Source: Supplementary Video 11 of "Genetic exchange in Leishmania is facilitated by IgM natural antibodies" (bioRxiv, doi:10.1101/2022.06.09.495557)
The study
The authors ask whether components of host blood, in particular IgM antibody, affect how Leishmania parasites behave and exchange genes, in culture and inside the sand fly gut.

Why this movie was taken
It is one of a set of midgut videos taken about 30 min or 24 h after a second blood meal, to look at parasites inside the vector and compare them with parasites in culture. An infected sand fly (Lutzomyia longipalpis in the methods) took a second, uninfected blood meal containing 500 µg/mL IgM (bovine in the methods); its midgut was dissected 24 h later. The parasite is probably L. major, but the caption does not name the species. Partially digested red blood cells are visible. There is no fluorescent marker; the colours are those of the sample under the microscope. Methods say midgut videos were taken with a phone camera on a stereomicroscope eyepiece. Single panel; the caption mentions arrows. Scale bar 50 µm. No clock; frame interval and real duration not stated.

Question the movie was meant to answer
How are the parasites arranged in the midgut contents a day after this meal, and does the arrangement change during filming?

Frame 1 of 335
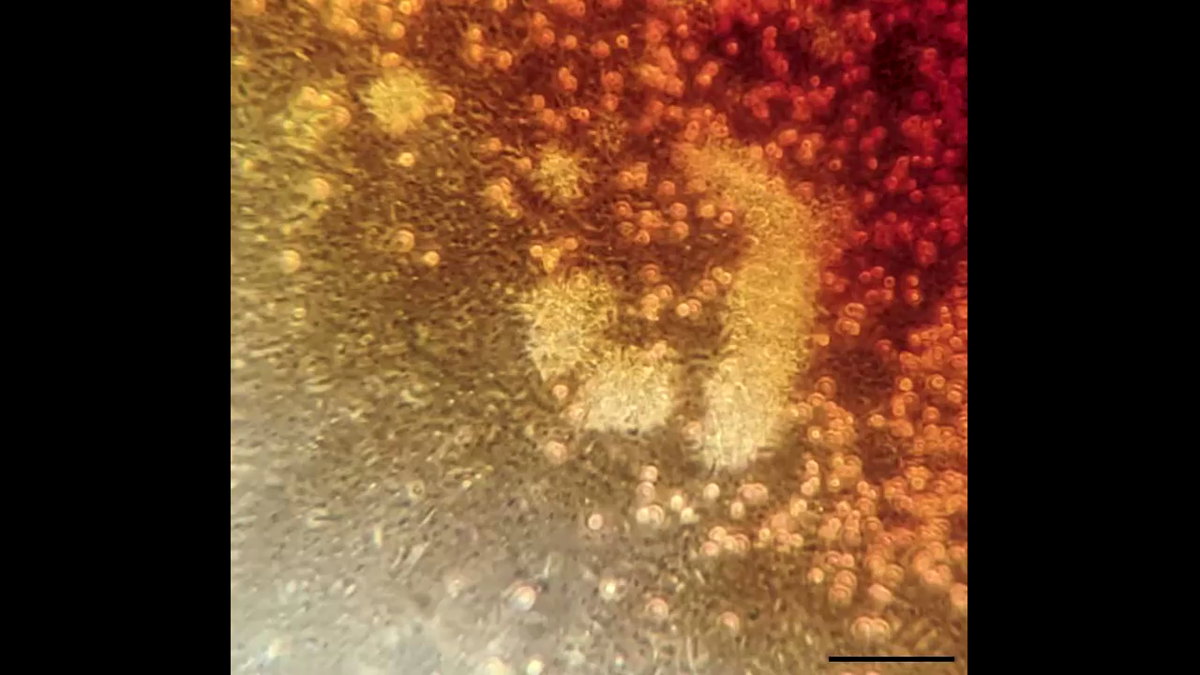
The midgut of a blood-fed sand fly is where Leishmania multiplies, here as promastigotes: slender cells, each normally pulled forward by a beating anterior flagellum. In other work, a second blood meal makes infective forms revert to dividing ones and expands the population. This meal also supplied IgM, a pentamer that can bind several surface antigens at once and so could cross-link neighbouring parasites. The experiment asks whether the parasites are free or gathered a day later, and whether that arrangement holds, since close contact might favour genetic exchange.

The population is now split between two states. Many parasites lie singly as thin, elongated cells throughout the fluid, while others are packed into dense masses: several rounded clusters, two of them touching and each about 30–40 µm across, and a curved, elongated mass well over 100 µm long. Slender cells or flagella fringe the edges, so these are parasite aggregates rather than clumped blood. Round red cells, still numerous on the side toward the hemoglobin-rich meal, mostly lie outside them, showing that digestion is incomplete. IgM cross-linking is a plausible cause, but parasite-secreted gel or adhesion between flagella could also hold the masses together, and one frame cannot show whether they are moving.

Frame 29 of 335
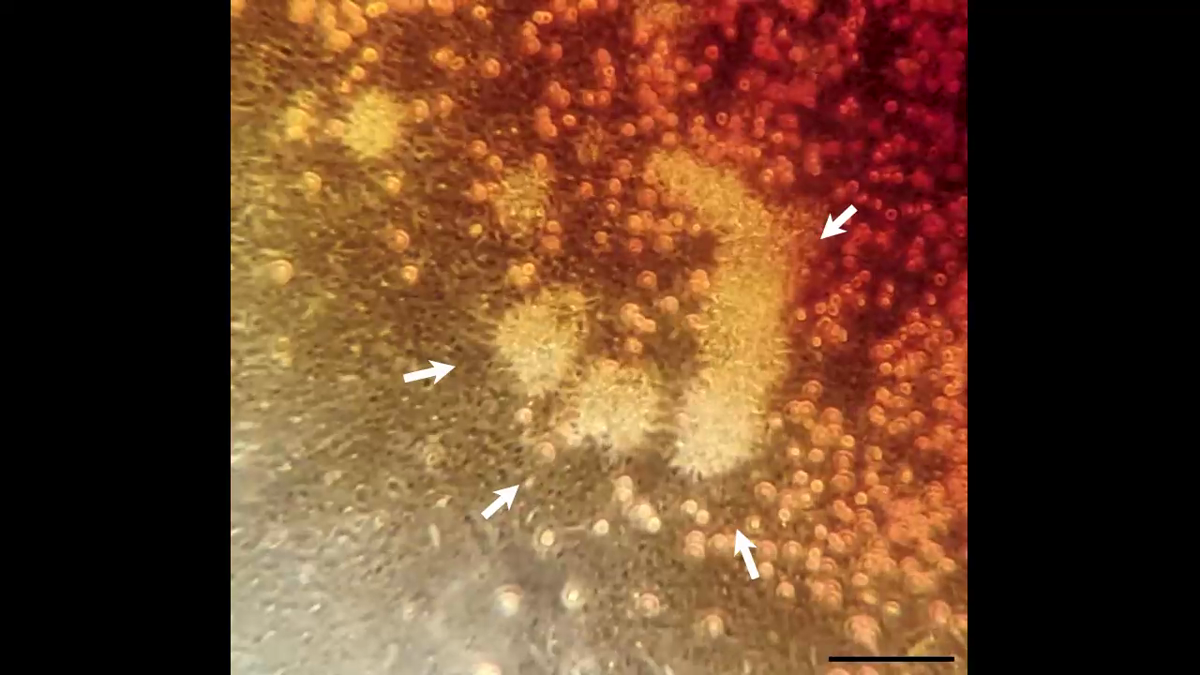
The aggregates hold together while the parasites in them stay active. From frame to frame the slender cells or flagella fringing each mass change angle and position, as expected of beating flagella, yet the three largest (now arrowed) keep their identity and none visibly breaks up. That weakens the idea of a chance crowd of swimmers, which should disperse, and favours a real adhesive bond, though not specifically IgM over secreted gel or flagellar adhesion.

Clusters and red cells drift broadly the same way, so most of the displacement is probably flow in the preparation or stage movement rather than directed swimming. The drift is uneven, and it changes how the masses sit beside one another. The long mass moves about 6 µm closer to the middle cluster, so the fluid gap between them narrows from about 16 to 10 µm, while the two touching rounded clusters loosen to contact through their fringes and the left one rounds up. The masses therefore seem deformable and only loosely linked, probably moved by flow, flagellar forces or both. Free parasites still surround them, with no clear recruitment over this short interval.

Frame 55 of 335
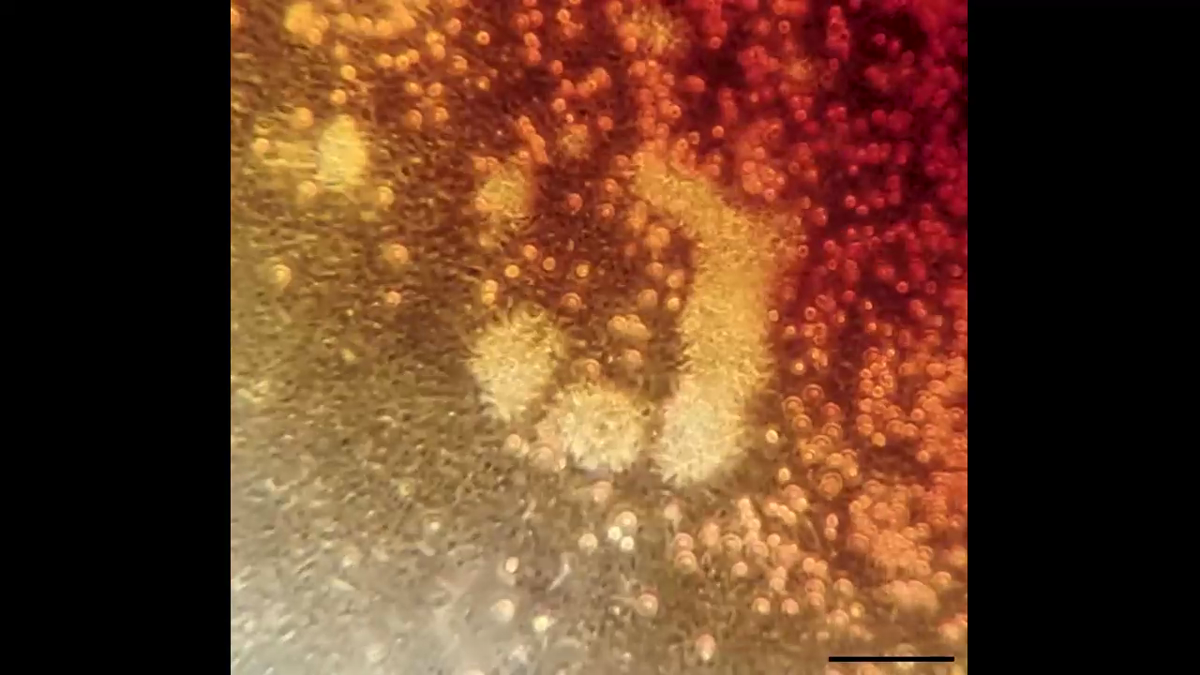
The three main aggregates persist as separate bodies, so adhesion is still holding against the parasites' own motility. Slender cells or flagella keep changing position around their rims, yet no mass sheds an obvious stream of swimmers. The two rounded clusters, which began in contact, now part: the fringes that still met early in the interval draw back and leave a clear fluid gap several micrometres wide. That first contact was therefore weak, and bonding seems stronger within each mass than between neighbours. The gap on the middle cluster's other side, toward the long mass, barely changes. The spiky outline of the middle cluster suggests cells arranged outward from a shared core, although which end of each parasite is anchored cannot be resolved.

The small cluster above them turns from an open tangle into a rounder, denser-looking patch. Its parasites may be drawing together, but rotation or a shift in focal depth would look similar, and no arriving cells can be followed into it. The masses and nearby red cells continue a mostly shared, slightly uneven drift, as expected of soft bodies carried by flow. Many parasites remain outside, so aggregation is still partial.

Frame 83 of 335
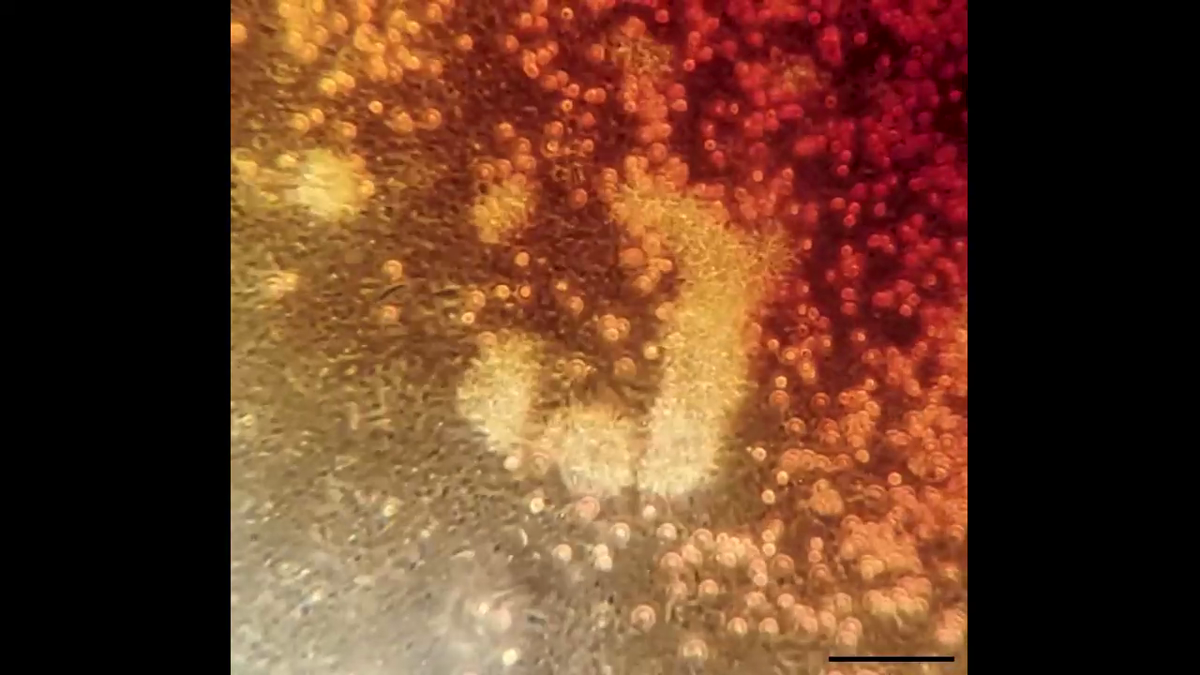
The parasites stay bound within their own masses while the whole preparation keeps drifting; red cells between and below the aggregates shift much the same way, so the aggregates are mostly carried rather than swimming as units. Flagella or slender bodies still shift around the rims, but no mass sheds a visible stream of parasites.

The middle cluster and the lower end of the long mass now nearly meet. Their gap varies little for most of the interval, then narrows to a thin seam by the current frame. Uneven flow on soft bodies, or flagellar pushing, could bring them together; with the seam still visible, this is proximity, not yet adhesion or fusion. The left cluster also narrows, consistent with a deformable mass, although tilt could contribute.

The small upper cluster became slanted before appearing compact again, so its earlier apparent tightening was more likely rotation, focus or reversible deformation than lasting recruitment.

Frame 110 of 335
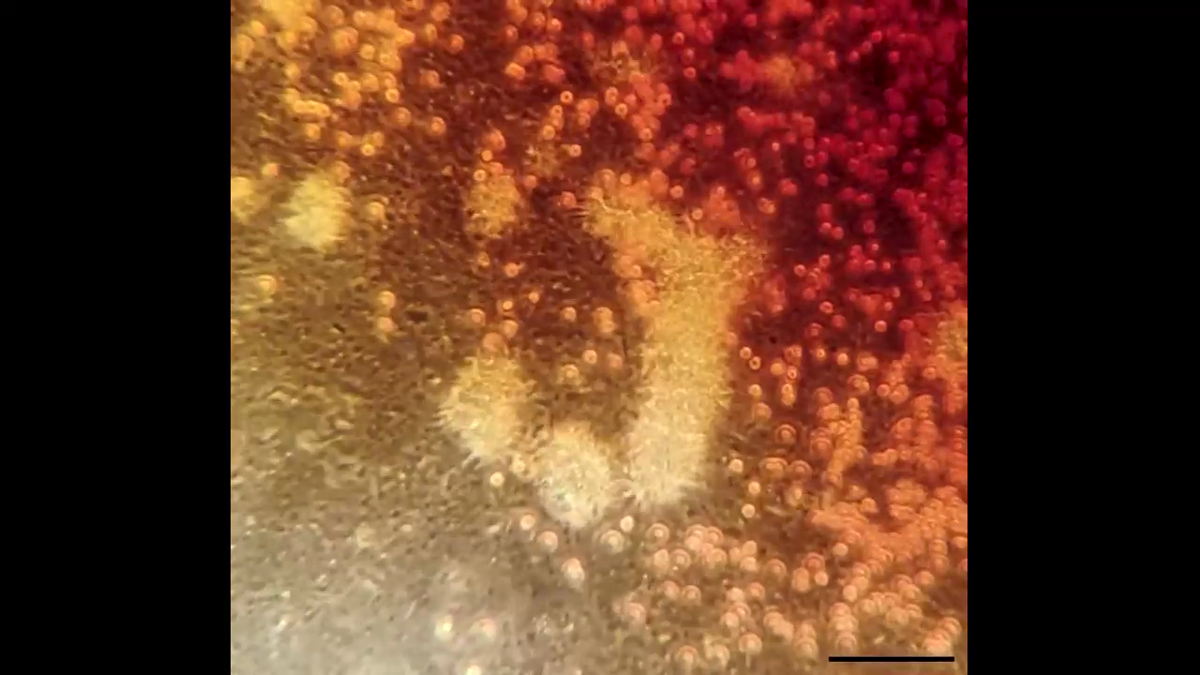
The parasite masses touch and then let go. Early in the interval the middle cluster and the long mass press together along the lower part of their facing sides, over somewhat under 20 µm, until the seam there almost disappears. They then draw apart again, leaving a gap bridged at most by their fringes. Contact alone is therefore not enough to bind these two: any bond between them at this stage is weaker than the forces moving them, whereas adhesion within each mass still holds.

The middle cluster also changes from broad to taller and narrower, while the left one fills out again after its earlier narrowing. Such reversible changes fit soft, rotating bodies, and by turning the middle cluster away they could have helped break the contact. Nearby red cells shift in broadly the same direction but by unequal amounts, so uneven flow probably accounts for much of the separation, with flagellar pushing a possible contributor.

At the long mass's upper corner, slender parasites or flagella keep changing position in a loose brush, yet the corner stays attached. Single parasites remain outside, with no clear recruitment or release.

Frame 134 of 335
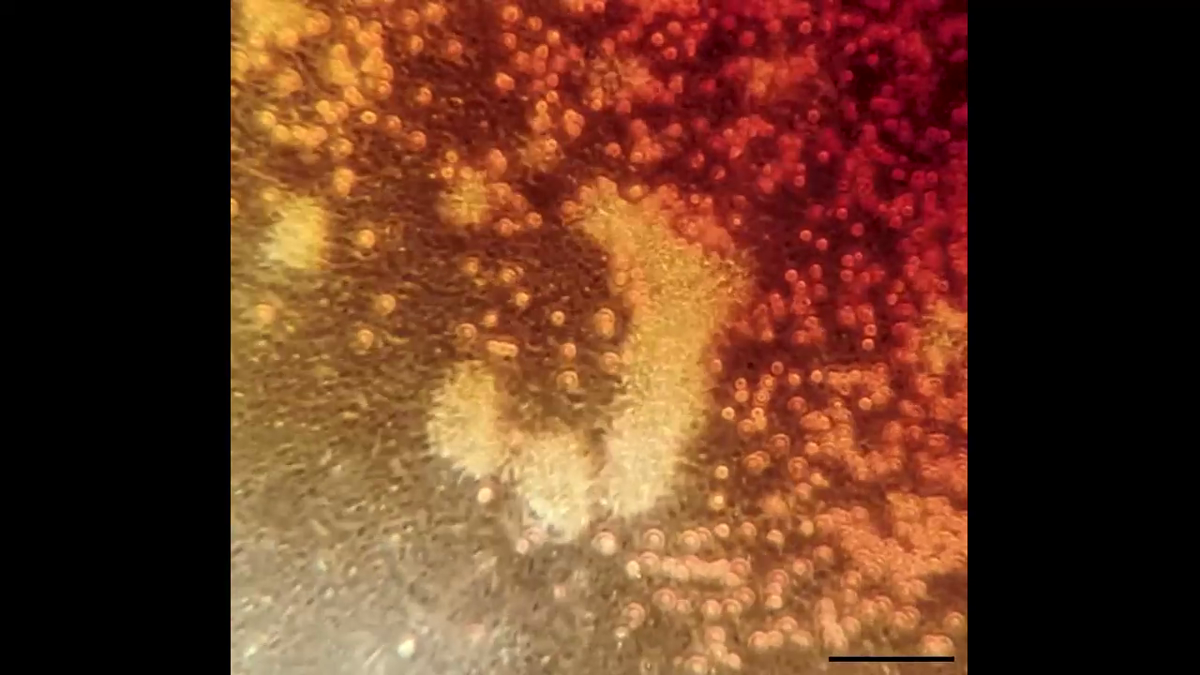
The left and middle clusters come back into contact, so the masses begin to form a chain. The fluid gap between them, with a red cell and a few slender bodies in it at the start, closes early in the interval; the clusters then meet at one corner and stay there to its end. Adhesion, tangled fringes or simple pressing by flow could hold that corner, and the contact is still narrow.

The middle cluster and the long mass behave differently. After letting go of each other they stay apart for most of the interval, and the gap then narrows late to a thin, still visible seam, with flagella or slender bodies moving in both fringes.

The long mass leans as its lower end shifts about 9 µm sideways and its upper end only about 2 µm, without breaking. Its parasites are therefore bound well enough to pass a pull along the mass, yet loosely enough to let it bend. Nearby red cells drift at unequal rates, and some below the masses fall into short rows, so shear in the fluid is a likely driver; red-cell adhesion could also contribute to the rows. The left cluster is narrower again, probably by rotation or deformation, with no clear loss of parasites.

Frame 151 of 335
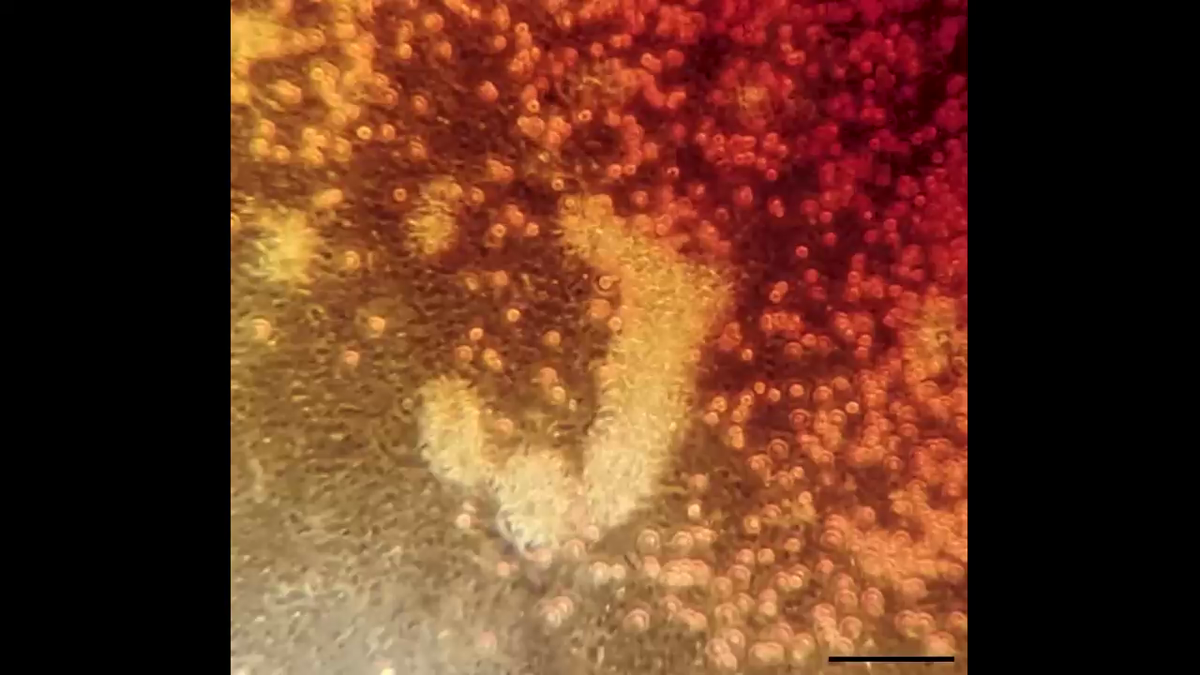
The parasite masses continue to drift as a loose chain of distinct soft bodies. The left and middle clusters keep touching at one corner, and the middle cluster and long mass stay separated by a narrow seam, with red cells now at its lower opening. Prolonged closeness has still not produced visible fusion, even with the fringes in reach of each other. The left cluster becomes slimmer and more slanted, again fitting rotation or bending.

The long mass also carries blood cells with it. A patch of red cells stays in the notch along its upper shoulder while nearby single red cells change their spacing relative to it. These cells may be trapped in the fringe or stuck to parasites, or may simply share the local flow; IgM binding is possible but untested here.

At the shoulder beside them, slender parasites or flagella keep changing position without visibly peeling away, so local motility has not loosened the mass. Free parasites remain around it, with no clear recruitment.

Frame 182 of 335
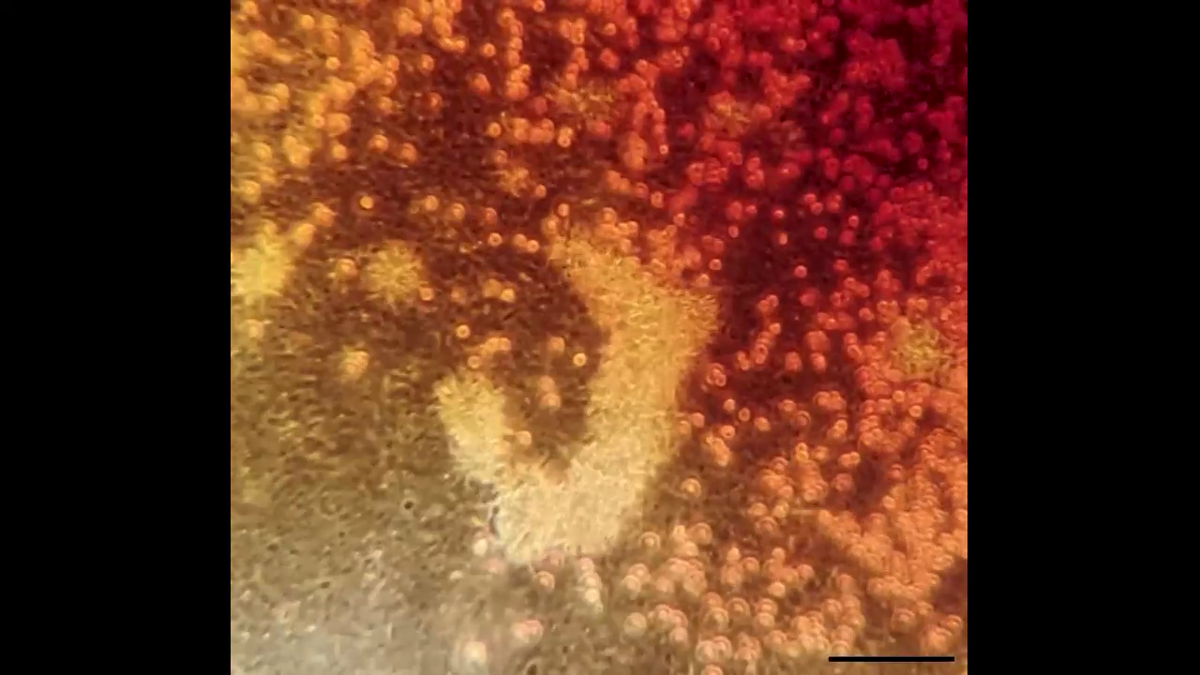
The three masses now become one continuous hooked body. The seam between the middle cluster and the long mass thins and disappears within roughly the first third of the interval, and it stays closed as the joined mass drifts. Red cells that sat at its lower opening end up below the mass, perhaps pushed out as it closed. The earlier contact between these two covered less than 20 µm and was lost; this one spans about 30 µm, so many more parasites can bridge it. Interdigitating fringes could let flagella entangle, or let IgM or secreted gel link neighbouring parasites. Pressing together or overlap in depth would look similar, so the test is whether the join survives the next pull.

The left cluster's link strengthens at about the same time. Its corner contact with the middle cluster widens to a neck of about 15 µm, and the seam there fades too, so this join looks as dense as the other but is only about half as wide. Red cells stay in the long mass's shoulder notch, while some along its inner edge change position relative to it, suggesting that not all are firmly bound. The small upper cluster is again a rounded, radiating rosette, without visible recruitment.

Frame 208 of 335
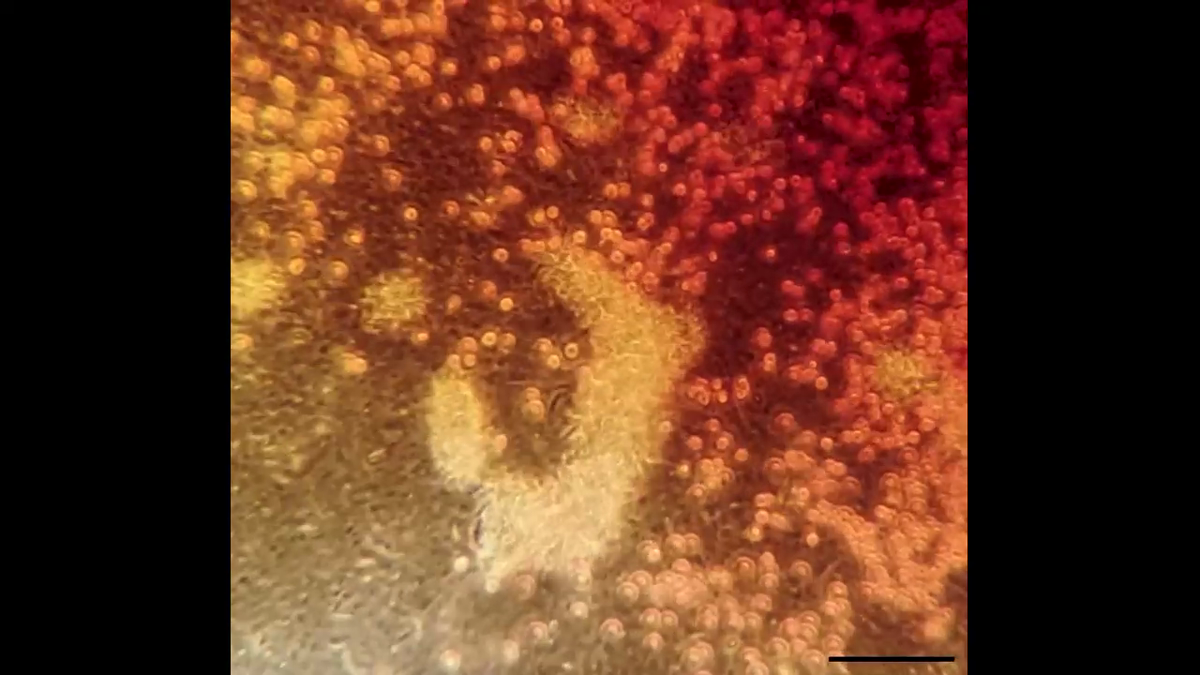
The join between the middle cluster and the long mass holds: no seam reopens as the combined body drifts, even as red cells beside it are rearranged. That favours a real bond over brief pressing together, although overlap in depth is not excluded, and the movie cannot tell flagellar entanglement from IgM or gel.

The left cluster's link proves weaker. It keeps its neck of about 15 µm for most of the interval, but in the last few frames a notch opens on its outer side and the neck shrinks to about 6 µm. The cluster lags behind the descending mass and ends as a smooth upright oval hanging from this remnant, which acts like a hinge. The join with the smaller contact, with fewer parasites to bridge it, is the one that yields.

Beside the long mass, a slanted row of red cells swings to lie crosswise against its flank, largely keeping its order. Local shear probably turned the row, and the cells may be lightly stuck to one another. Two small parasite rosettes, one at each side of the large mass, also persist, the farther one among red cells. Neither visibly merges with it, and many single parasites remain free.

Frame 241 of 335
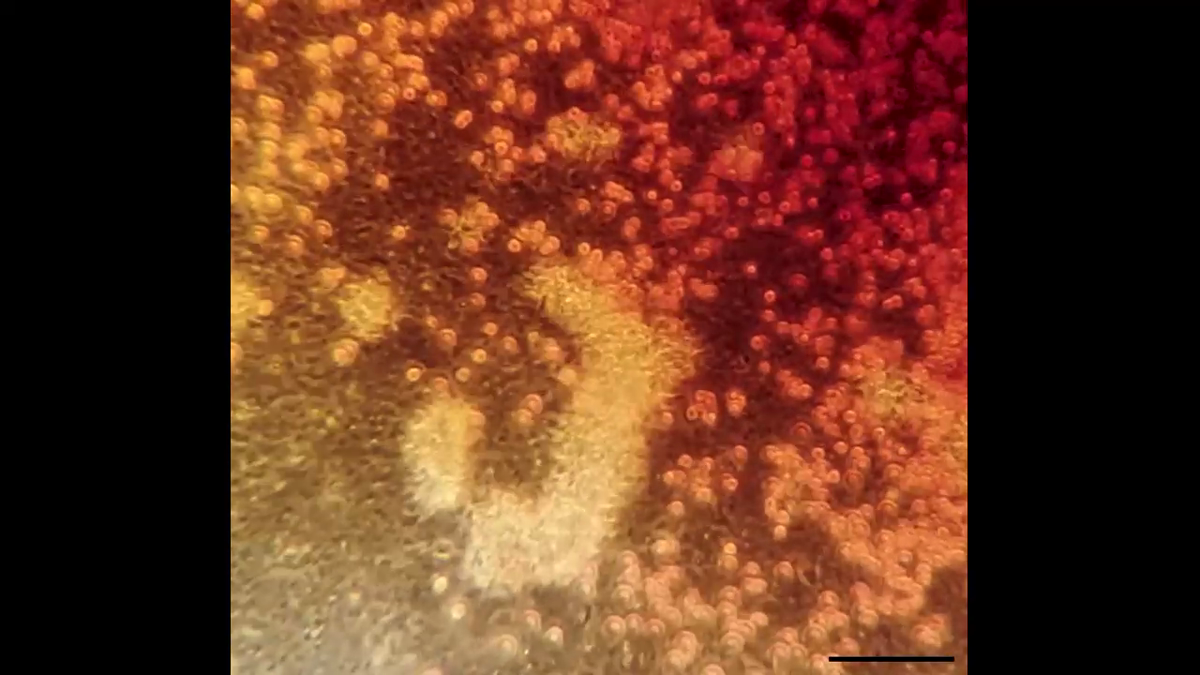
The join between the middle cluster and the long mass holds under continued drift: no seam returns, and the two move as one bent body. Its upper end shifts farther toward its lower edge than that edge itself moves, so the mass shortens slightly without splitting, as expected of a soft, cross-bonded body, though tilt could contribute.

The left cluster's hinge weakens instead. Its neck thins until only the fringes seem to meet, and its lower end looks more brush-like, so few parasites probably still bridge there; full detachment is not clear.

Beyond the long mass's shoulder, a faint granular patch becomes a more distinct clump among red cells, and a loose tangle appears above the left cluster. These could be small parasite rosettes holding or overlying red cells, but focal change could also have revealed them, so they are not evidence of new assembly. Red cells still line the shoulder, consistent with weak attachment or trapping there.

